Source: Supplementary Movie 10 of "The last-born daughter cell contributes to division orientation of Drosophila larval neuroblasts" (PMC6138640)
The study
The authors film neuroblasts, the stem cells of the Drosophila larval brain, in whole cultured brains. They use laser ablation and RNAi to ask what sets the orientation of the division axis from one cell cycle to the next. Each division produces a smaller daughter, the ganglion mother cell.

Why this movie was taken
It is an RNAi example. One neuroblast expresses Worniu-GAL4-driven RNAi against cindr, an actin regulator, and is followed through two successive divisions. PH::RFP (magenta) marks cell membranes. Asl::YFP marks centrioles and Baz::GFP marks the apical polarity side; both are shown in green, so they are told apart by shape and position. Left panel: merge; middle: Asl::YFP and Baz::GFP in grey; right: PH::RFP in grey. Yellow arrow: apical centriole. Yellow arrowheads: limits of the Baz crescent. Confocal stacks were taken every 210 s; the printed clock (hh:mm:ss) runs from 00:00:00 to 01:17:00. Some frames are repeats. Scale bar 5 µm.

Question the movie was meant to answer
In a cindr RNAi neuroblast, how do the apical centriole, the Baz crescent, the spindle and the division axis compare between the two divisions?

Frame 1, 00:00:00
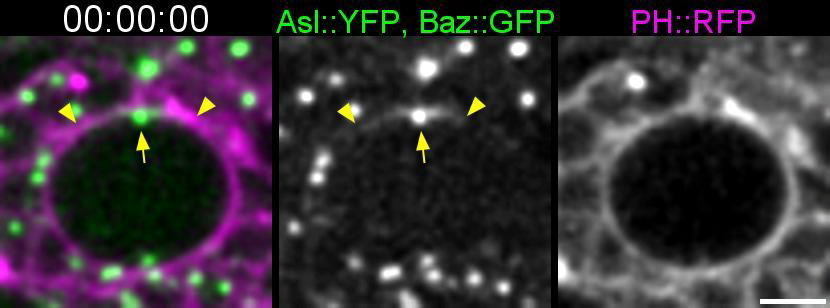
The cell filling the field is a larval neuroblast, a stem cell that divides unequally to renew itself and bud off a small ganglion mother cell (GMC). In wild-type neuroblasts, Baz/Par-3 and its aPKC–Par-6 partners occupy the apical cortex and drive fate determinants basally. Pins and Mud then anchor the spindle to that apical domain, so the basal side becomes the GMC. The apical centrosome normally stays active and tethered to the apical cortex through interphase (PMC7433902), and the axis changes little from one cycle to the next. Here cindr, which encodes a CD2AP/CIN85-family adaptor linked to actin remodelling and adhesion (PMC5678704), is targeted by RNAi, testing whether this axis memory survives into a second division.

The neuroblast is already polarized but undivided, most likely in metaphase. Baz forms a shallow apical crescent, strongest in its middle, and the apical centriole sits directly beneath that peak, so centrosome and polarity agree at the outset. A single compact crescent suits this stage, because wild-type Par proteins gather into a cap near metaphase and hold it for about 4 min (PMC6524966). PH::RFP outlines one smooth oval cell, about 14 by 12 µm, with no furrow. Many Asl spots crowd the basal side; most probably belong to neighbouring cells, perhaps earlier daughters, so the neuroblast's second centriole cannot be identified confidently. Knockdown efficiency is not visible either.

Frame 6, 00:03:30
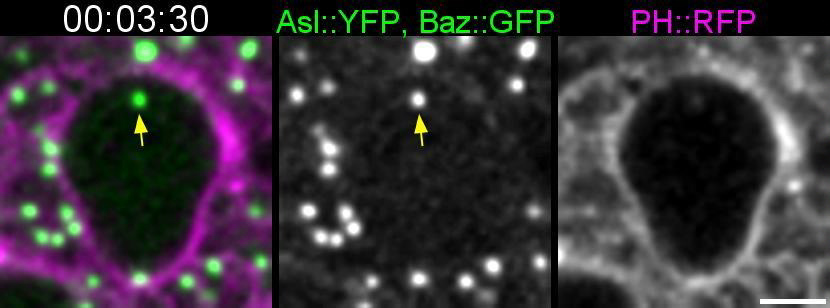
The neuroblast is now changing shape along its apical–basal axis, probably in anaphase as it prepares to bud off a GMC. PH::RFP shows the oval cell becoming a pear about 15 µm long, broad apically and tapering basally, with no discrete furrow yet. That asymmetry fits wild-type neuroblasts, where myosin clears from the apical cortex about a minute before the basal cortex, so the apical side expands more (PMC5680339). A control neuroblast carrying the same markers passes through the same pear shape just before its furrow closes.

The apical centriole has left the cortex and sits almost 2 µm inside, as expected of a spindle pole. An Asl spot at the basal tip lies almost directly opposite and may be the second pole, though a neighbour's centriole is possible. That line runs close to the former crescent's midpoint, suggesting the first spindle respects polarity. Baz is no longer distinct, probably because the Par cap breaks up and spreads during anaphase in wild type (PMC6524966), although a changed focal plane may add to this.

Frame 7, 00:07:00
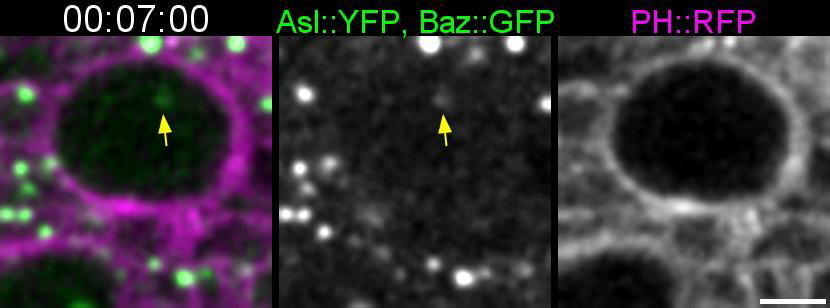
The neuroblast has divided unequally: within 3.5 min its furrow closed across the narrow basal part, confirming that the pear shape was anaphase. PH::RFP now outlines a rounder cell, about 13.5 by 10.5 µm, with a continuous basal membrane where cytoplasm ran on before. Just beneath it, a small compartment lies where the basal tip was and is probably the new GMC, partly out of plane. The brightest membrane is at this interface, as expected where two daughter membranes meet and membrane collects at the closing furrow. Furrow ingression therefore succeeded despite cindr RNAi, though abscission cannot be judged, and the first division followed the original Baz axis closely.

The apical centriole stays with the neuroblast, about 2.5 µm below the apical cortex, but now lies nearly 2 µm to one side of its earlier position. It is much fainter, probably because it moved out of focus, so this shift may be partly drift. Baz still forms no clear crescent.

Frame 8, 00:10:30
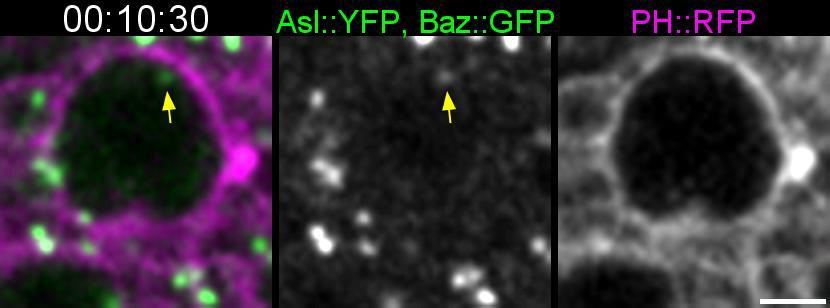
The neuroblast is rounding up as it leaves mitosis, as expected when the cortex relaxes after cytokinesis. Its PH::RFP outline has gone from a flattened oval to nearly circular, about 12 µm each way, and the added height is mostly basal. A small membrane-rich bump pushes inward there, at the GMC interface. It is probably the start of the plasma membrane extensions that normally grow from this interface: a control neuroblast with the same markers raises a similar bump within about 10 min of dividing. A neighbour pressing in remains possible.

The apical centriole stays in the apical half and now sits about 1.5 µm from the cortex, at least 1 µm closer than before. This fits the return to the cortex known from wild-type neuroblasts, where the daughter centriole keeps its microtubule aster after division. The centriole is still faint, and neighbouring Asl spots have shifted too, so a change of focal plane could contribute. Baz shows no crescent, as expected between mitoses.

A very bright PH::RFP mass, about 2.5 µm across, has appeared against the neuroblast's side. It lies well away from the division site, so it is probably a neighbour's membrane rather than this cell's midbody.

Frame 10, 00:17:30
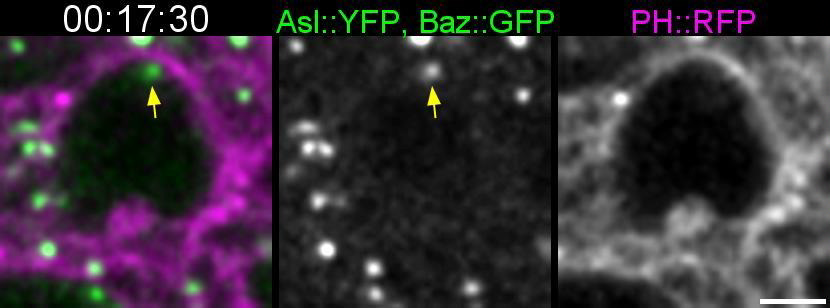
The neuroblast is re-entering interphase with its centriole held at the apical side, opposite the new GMC. The arrowed centriole brightened by 00:14:00, so its earlier faintness was probably focal, and moved about 1 µm up and toward the cell's midline. It now lies about 1 µm beneath the cortex, closer to the line running from the GMC interface to the apex. This fits microtubules of an active centrosome anchoring it there, which in wild-type neuroblasts carries axis information forward, though microtubules are not labelled. Baz still forms no crescent, so the position does not depend on a visible one.

Basally, the interface bump became a rounded, PH::RFP-filled knob roughly 3 µm wide by 00:14:00 and then persisted. Its place, timing and dense membrane signal match the plasma membrane extensions that project into the neuroblast from its newest GMC interface in this study's control films, where Cindr::GFP also localizes. This cell therefore still builds such a protrusion despite cindr RNAi, although one plane cannot show whether it is reduced.

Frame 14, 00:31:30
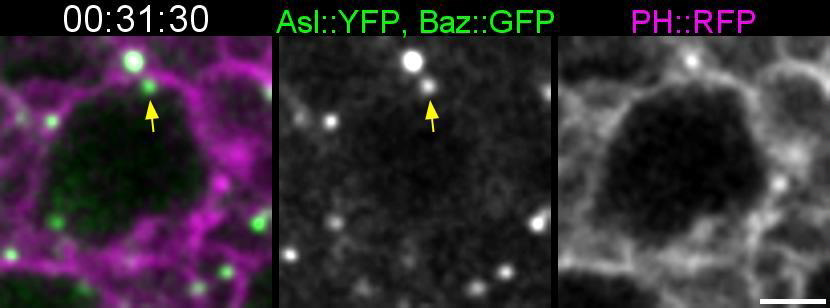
The neuroblast is now in interphase, keeping its apical centriole anchored while the rest of the cell settles after division. The centriole reaches the apical cortex by 00:21:00 and stays within a micron of it through 00:31:30. The whole cell has shifted in the field, but neighbouring landmarks moved with it, so the centriole's apical position is stable. Baz still forms no crescent, so for about 25 min after division the clearest visible mark of the old axis is this centriole. In wild-type neuroblasts its microtubules hold it there; here cindr RNAi has not visibly dislodged it.

Basally, the PH::RFP knob narrows from 00:21:00 onward and flattens into a low, broad bulge, so the membrane extension is probably retracting or leaving the plane. A control neuroblast's extension also shrinks gradually during interphase. A weaker Asl spot lies in the basal-lateral corner at 00:28:00 and 00:31:30. It could be the neuroblast's mother centriole, which in wild type separates from the apical cortex and moves basally, but a neighbour's centriole cannot be excluded.

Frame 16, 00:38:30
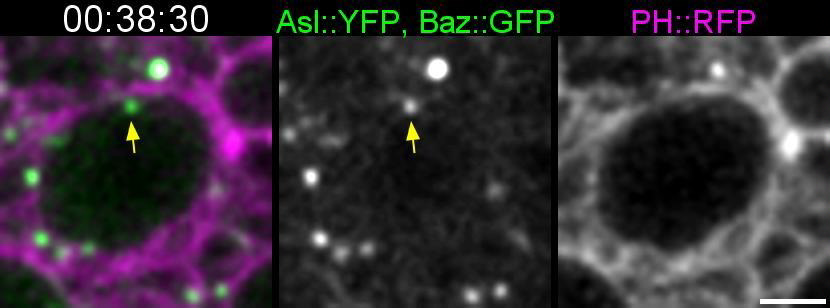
The neuroblast keeps its active-side centriole at the apical cortex through interphase, but the centriole is not fixed to one point there. It slides sideways by roughly 1.5 µm by 00:38:30, ending near the middle of the apical side, within about 10° of the old pole and within about 1.5 µm of the cortex. Some of this could be cell rotation or a focal shift, since surrounding cells also look different, so it is modest drift rather than clear loss of anchorage. Baz still forms no crescent, so nothing yet shows which position the next axis will follow.

The basal bulge has gone and PH::RFP now outlines a smooth oval, about 13 by 12 µm. This fits the interface membrane being withdrawn before rounding for the next mitosis, as in a control neuroblast, whose extension also disappears as it rounds. The weak basal Asl spot appears mid-basally at 00:35:00, then one of several spots lies along the basal margin. That would suit a wandering mother centriole, but its identity remains uncertain.

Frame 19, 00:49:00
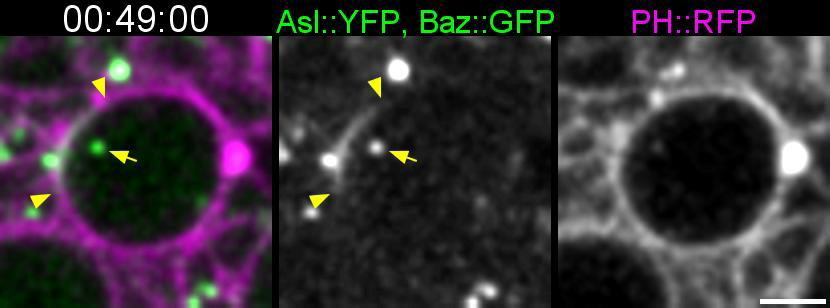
The neuroblast is entering its second mitosis and rebuilding polarity on a new axis. By 00:45:30 PH::RFP outlines a smooth, nearly round cell, as expected of mitotic rounding. Baz has returned as a faint, broad crescent, which by 00:49:00 is brighter and roughly half as wide, fitting the apical cortical flow that gathers wild-type Par patches into a compact cap near metaphase (PMC6524966). Its midpoint lies about 55–65° from the former apical pole, on the cell's flank. In a control neuroblast with the same markers, Baz instead returns around the apical centriole, within about 10° of its previous position.

The centriole left the cortex, sitting 2–2.5 µm inside, and first lay off the crescent's centre, still nearer the old pole. It then swung about 35–40° to sit beneath its middle, while Baz's midpoint barely moved. A second Asl spot, nearly opposite at 00:45:30, is probably the other centrosome; a very faint spot at 00:49:00 suggests it turned too. Centrosomes therefore appear to align with Baz, probably through Pins–Mud pulling, rather than preserving the old axis. Whether cindr loss caused this reorientation needs more than one cell per condition, and tilt out of plane could alter the angle.

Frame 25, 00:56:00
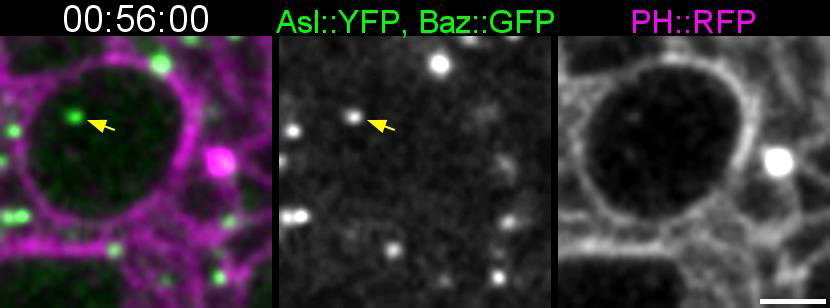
The neuroblast passes through its second metaphase on the new axis and has probably divided by 00:56:00. At 00:52:30 Baz still spans the same flank, though patchier, with its midpoint almost unmoved. The arrowed centriole lies near that midpoint, so polarity and the putative spindle pole still agree away from the old apical pole. The cell is still round there, with no small compartment beside it.

By 00:56:00 Baz is undetectable and PH::RFP shows a flattened oval, about 12 by 10 µm inside its membrane and shortest along the new axis. A compartment roughly 4–5 µm across, fully outlined by membrane, now separates that flattened side from the bright membrane mass that touched the neuroblast 3.5 min earlier. It lies roughly opposite the arrowed centriole and is probably the second GMC. The same flattened shape followed furrow closure in the first division, and a control neuroblast goes from pear to this shape in under 1.5 min, so the anaphase pear and furrow could fall between samples. Surrounding cells shifted as well, so a changed plane may contribute.

The arrowed centriole appears to jump about 2 µm outward to the cortex at 00:52:30, then lies about 3 µm inside by 00:56:00. This could be a spindle pole moving under cortical pulling. However, the faint PH::RFP focus that accompanies it before and after stays inside the cell at 00:52:30, so the cortical spot may be another centriole.

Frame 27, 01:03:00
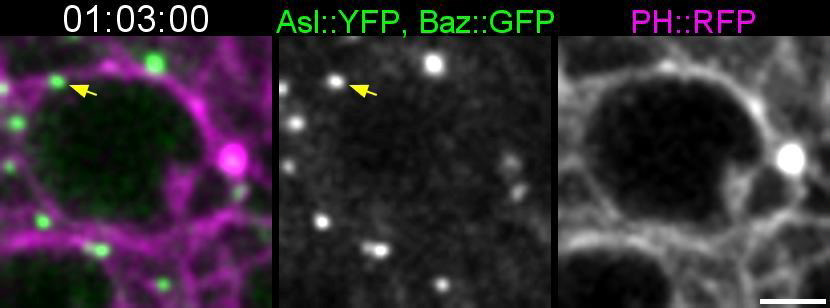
The neuroblast, having probably divided, is returning to interphase on the rotated axis. By 00:59:30 PH::RFP thickens and blurs where the cell faces the small presumed GMC, roughly opposite the arrowed centriole. By 01:03:00 a membrane-rich knob 2–3 µm wide pushes into the neuroblast there, closely repeating what followed the first division. It is probably again the plasma membrane extension that grows from a new neuroblast–GMC interface, which supports reading this compartment as the second GMC, though lineage is not labelled. The site lies about 60–70° from the first GMC's.

The arrowed centriole reaches the cortex by 00:59:30 and stays there, on the side that carried Baz. It shifts perhaps 10–15° back toward the former apical pole, within focal uncertainty. The active centrosome's microtubules probably re-anchor it, as after the first division but sooner. Baz forms no crescent, as expected after mitosis.

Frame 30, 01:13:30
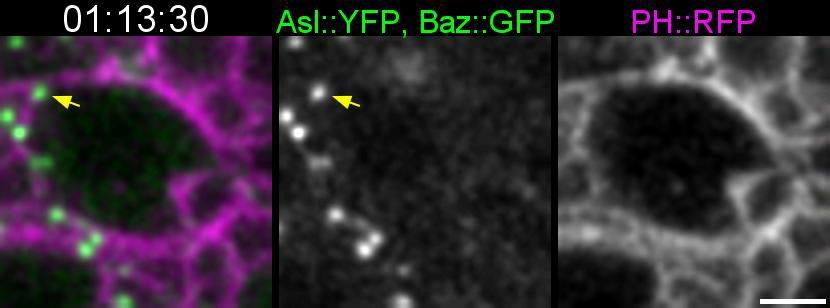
The neuroblast is settling into interphase with its centriole anchored on the rotated side, nearly opposite the second division site. The arrowed centriole stays at the cortex throughout. It slides about 1.5 µm along it, mostly by 01:06:30, ending within about 10–15° of the point opposite the presumed new GMC. This undoes most of the slight return toward the original apical pole, so that return looks like wobble or focus rather than recovery of the old axis. Microtubules probably hold the centriole there, because Baz still forms no crescent.

The presumed GMC remains a closed PH::RFP-lined compartment, about 3.5–4 µm across in this plane. The membrane knob at its interface persists as a wedge pointing into the neuroblast, consistent with the interface extensions of control cells. That strengthens the compartment's identification as the new GMC, although abscission and lineage cannot be confirmed. Cytokinesis thus probably succeeded again. The division axis differs between cycles, while the centriole and Baz side still match each division; linking that to cindr loss needs many cells of each genotype.

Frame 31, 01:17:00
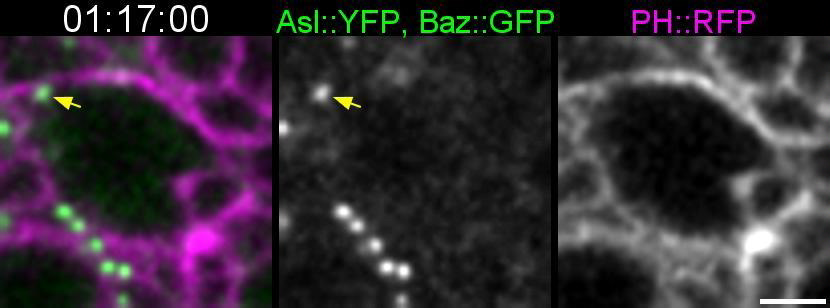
The neuroblast ends the movie in early interphase with its new axis intact. The arrowed centriole stays at the cortex on the rotated side, moving no more than about 0.3 µm, while many neighbouring Asl spots appear, vanish or regroup, mostly through a focal change. Its position is therefore stable, probably held by its microtubules, and Baz has not yet rebuilt a crescent. The presumed new GMC stays enclosed by PH::RFP opposite it, its membrane-rich interface still indenting the neuroblast.

A very bright PH::RFP mass, about 2.5 µm across, appears where the GMC's far side meets neighbouring cells. It lies off the neuroblast–GMC interface, so it is probably a neighbour's folded or accumulated membrane rather than this division's midbody.

Across both cycles, centriole, Baz and division axis agreed within each division, yet the axis turned by roughly 50–60° between them. A control neuroblast with the same markers rebuilt Baz within about 10° of its old position. This suggests that axis memory, not spindle–polarity coupling, was lost, though one cell of each kind cannot attribute that to cindr.

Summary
This larval neuroblast renews itself by dividing unequally: Baz marks the apical side, and the GMC buds off opposite. At 00:00:00, probably in metaphase, the apical centriole sat beneath the Baz crescent. The cell elongated along that axis by 00:03:30 and completed its furrow by 00:07:00. Baz then showed no crescent until 00:45:30, while the centriole returned to the apical cortex by 00:21:00 and still lay there, after modest drift, at 00:38:30. At the next mitosis Baz reappeared on the cell's flank, about 55–65° from the old pole. The centriole, already inside the cell, swung beneath it by 00:49:00. Baz was still present at 00:52:30; by 00:56:00 it was gone and a presumed second GMC lay enclosed by membrane, roughly opposite the centriole. A membrane-rich knob then grew at each new interface, and the centriole stayed at the rotated cortex until 01:17:00. In wild-type neuroblasts, the active centrosome's microtubules keep it apical and Pins–Mud couples the spindle to polarity; these were not visible here. The cell thus probably kept its asymmetry but changed its axis.

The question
The movie answers this for one cell. In the first division, centriole, Baz midpoint and division axis agree (00:00:00 to 00:07:00). In the second, Baz and centriole again agree, but only after the centriole swings into line (00:45:30 to 00:49:00), and the presumed GMC forms roughly opposite (from 00:56:00). The axis turned by about 50–60° in this plane, although the centriole was still near the old apical side at 00:38:30; the movie's published description gives 53°. In a control neuroblast with the same markers, Baz returned around the centriole, within about 10° of its old position. Spindle microtubules are unlabelled, so spindle direction is inferred from putative poles. The second furrow fell between samples, and tilt could change the angle. One cell of each kind cannot attribute the turn to cindr loss, and the study's own films include a strongly misaligned division even after a control ablation.

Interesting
First, Baz appeared at its new position before the centriole lined up beneath it. Polarity may therefore choose the new axis and the centrosomes follow, although an earlier microtubule cue could have placed Baz. Confidence is moderate, given 210 s sampling. Faster 3D imaging with a microtubule marker, plus centriole ablation in interphase, would test this.

Second, a centriole held apically through interphase was not enough to bring Baz back to the old pole. The last GMC's interface might normally supply the missing cue: Cindr::GFP localizes there in this study's films, and one film shows strong misalignment after GMC ablation. The turn is clear, but this cause is a hypothesis. Comparing many control, cindr RNAi and rescued cells, with and without GMC ablation, would test it.

Third, the knob that followed each division resembles the plasma membrane extensions that control neuroblasts grow from the newest GMC interface. After the first division it shrank from 00:21:00 and was gone by 00:38:30; after the second it lasted to the end of the movie. The protrusion therefore still forms in this cell, perhaps because knockdown is partial or because cindr is needed for something else there. Confidence is low from one plane. Measuring extension volume and lifetime in 3D, with Cindr levels, would help.

